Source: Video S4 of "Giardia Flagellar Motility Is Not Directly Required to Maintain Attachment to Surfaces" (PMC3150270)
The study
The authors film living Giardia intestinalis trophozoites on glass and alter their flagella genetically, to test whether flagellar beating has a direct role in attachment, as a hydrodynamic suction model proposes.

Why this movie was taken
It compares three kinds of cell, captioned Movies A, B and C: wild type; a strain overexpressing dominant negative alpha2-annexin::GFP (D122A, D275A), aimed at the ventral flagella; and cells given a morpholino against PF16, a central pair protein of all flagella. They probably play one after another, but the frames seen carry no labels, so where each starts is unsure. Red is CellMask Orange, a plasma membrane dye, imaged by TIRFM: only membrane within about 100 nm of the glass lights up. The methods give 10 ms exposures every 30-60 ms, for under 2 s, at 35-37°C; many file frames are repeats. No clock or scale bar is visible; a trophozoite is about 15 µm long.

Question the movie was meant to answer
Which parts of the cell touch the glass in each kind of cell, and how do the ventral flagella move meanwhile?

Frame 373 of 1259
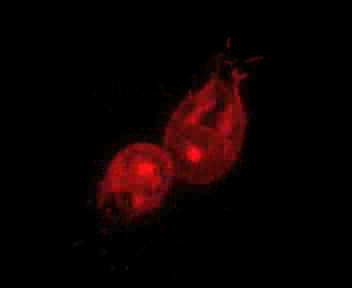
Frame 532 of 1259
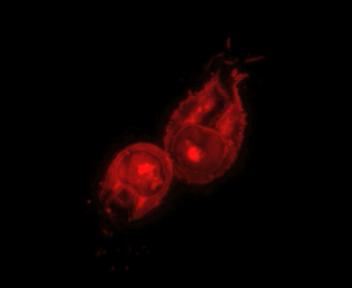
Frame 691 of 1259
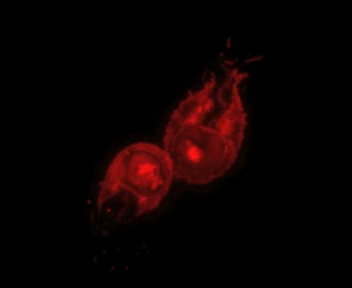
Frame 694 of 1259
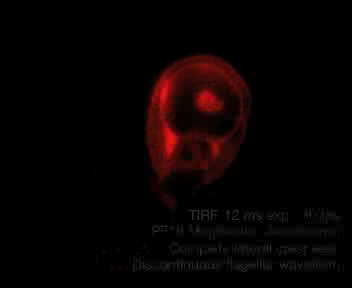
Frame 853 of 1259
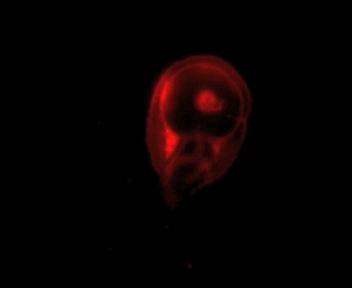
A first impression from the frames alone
Rear of an attached disc slowly loses close contact and partly regains it. Seen and measured in the earlier notes: the rear dome falls by over a third until about 658 and partly recovers, while the front rim loses less than a tenth and the neighbouring cell's disc holds steady. That neighbour argues against focus, bleaching or illumination drift. Inference: the rear dome probably rises by tens of nanometres while the rear crest remains traceable, so the disc may flex locally without losing its seal. A change in disc shape matters because conformational models of suction predict it.

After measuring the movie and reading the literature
Rear of a clinging Giardia dims, then recovers
In one attached Giardia, near-glass light from the back half of its suction disc and the groove behind it slowly faded by about a third, then partly returned, while the sealing rim stayed visible; because most of what changed was a smooth glow, one movie cannot tell whether the disc moved.

What cannot be settled comes first: these frames have one TIRF angle, so they cannot separate a rising membrane from a loss of diffuse light. No height was measured, and the cause is untested.

What is seen is one event in 1 of 4 attached cells. Giardia clings by a domed disc whose rim, the lateral crest, seals against the glass. In the lower annexin cell, from about frame 525 to 658, the rear dome falls to 0.64-0.71 of its 530-556 level, recovers to about 0.88 in 676-691, and is falling again at the end. The front falls 4-8% by then, at most 12% later; the neighbouring disc falls 2-3%. The cell does not shift and specks keep their height above background. The wild-type clip lacks it.

Two details change its meaning. The loss is not confined to the dome: the rear crest falls as far (peak 140 to 84) and the groove behind follows the same course (r=0.86). And more of the smooth floor is lost than of fine structure. The crest's step above the ring inside it stays at 25-34 grey levels while about 50 levels of floor go. In the one true detachment opened, Video S1, that step collapses from 61 to 0.4; in the PF16 cell it stays at 34-38 while the floor varies twofold.

I lean, at about 45%, to diffuse light from deeper membrane of the hind body, with the crest still near the glass. Hind-region images do form matching early and late blocks, and the left flank starts returning before the rear does. But several measurements go the other way. The flank stays flat from 571 to 634 while the rear keeps falling; its correlation is 0.55. The tail is bright at the glass at the minimum. Fine structure falls too, to 0.74-0.79, and the crest step dips from 31 to 25, as a lift of perhaps 30 nm would produce. A reversible rear loosening therefore stays open at about 28%. Local dome flexing with a fixed seal is weaker, about 12%, because crest and groove dim as well. A visible crest does not prove a watertight seal.

The nearest known result is the source paper itself, which reports posterior-lip opening during detachment and continual seal contact in attached cells. Figures 1-3 do not show this dimming; Figure 3C appears to show the neighbour. Later work describes flexion of the anterior overlap zone during detachment. What is left as new is partial, reversible rear dimming in one cell.

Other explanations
1. Rear disc and crest rise together, a partial and reversible rear loosening (about 28%). For: loss strongest at the rear; fine structure and crest step fall with it; rear-first release in S1 (rear crest 91 to 24, front flange 118 to 106) and in the paper. With 100 nm decay, a fall to 0.75 would be about 29 nm and to 0.58 about 54 nm (inference). Against: the step falls less than the crest total (31 to 25, versus 140 to 84) and lateral shields fall only to 0.81.
2. Local dome flex with the seal fixed, the first reader's reading (about 12%). For: the crest stays traceable along its length (lowest peak-to-ring ratio 1.17 to 1.28). Against: crest and groove fall with the dome.
3. Dye redistribution or less dyed cytoplasm above the rear disc (about 7%). Against: recovery within about 20 file frames. Not tested.
4. Focus, bleaching, illumination or codec (about 3%). Against: neighbour, specks, registration. Small bleaching-like drift is present (neighbour 0.93-0.99).
5. A looped or reversed clip: rejected, because the upper cell does not return to earlier states.
Something else: about 5%.

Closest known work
Nearest: PMC3150270 (opened, source): stepwise TIRF contacts, posterior-lip opening during detachment, reversible bare-area contact. Same: rear contact weakens first. Left as new: a partial dimming of the rear that reverses while crest and bare area persist, in 1 cell, mechanism unknown.
PMC8986099 (opened, passages): anterior overlap zone and posterior ventral groove regions control fluid flow and attachment; flexion of the overlap zone during detachment. Differs: anterior zone, tagged disc protein, detaching cells.
PMC9089883 (opened, passages): CellMask TIRF stages; the disc stays engaged when flange and groove contacts are disrupted by Flangin knockdown. Differs: a knockdown, not a reversible event in one cell. It cites a preprint titled as showing the disc is a flexible microtubule organelle (10.1101/213421); not opened.
PMC3243723 (opened, passages): discusses possible disc conformational change, argues against crest contraction, leaves disc dynamics open.
PMC3294438 (domed disc, median body protein): not in the open collection, not read.

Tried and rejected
Drift; bleaching, focus or illumination (neighbour a check, specks); looped or reversed clip; one scale factor or one offset for the whole rear (slope 1.10 with offset -59, but 0.69 with -13 at the rim), hence the split into fine and smooth parts; tail contact as driver (correlation -0.19); beat period from the lower cell's groove (dominated by slow drift, a check, so no real-time rate is claimed); wild-type rear gap (varies 7% to 26% by spot, no sustained fall).

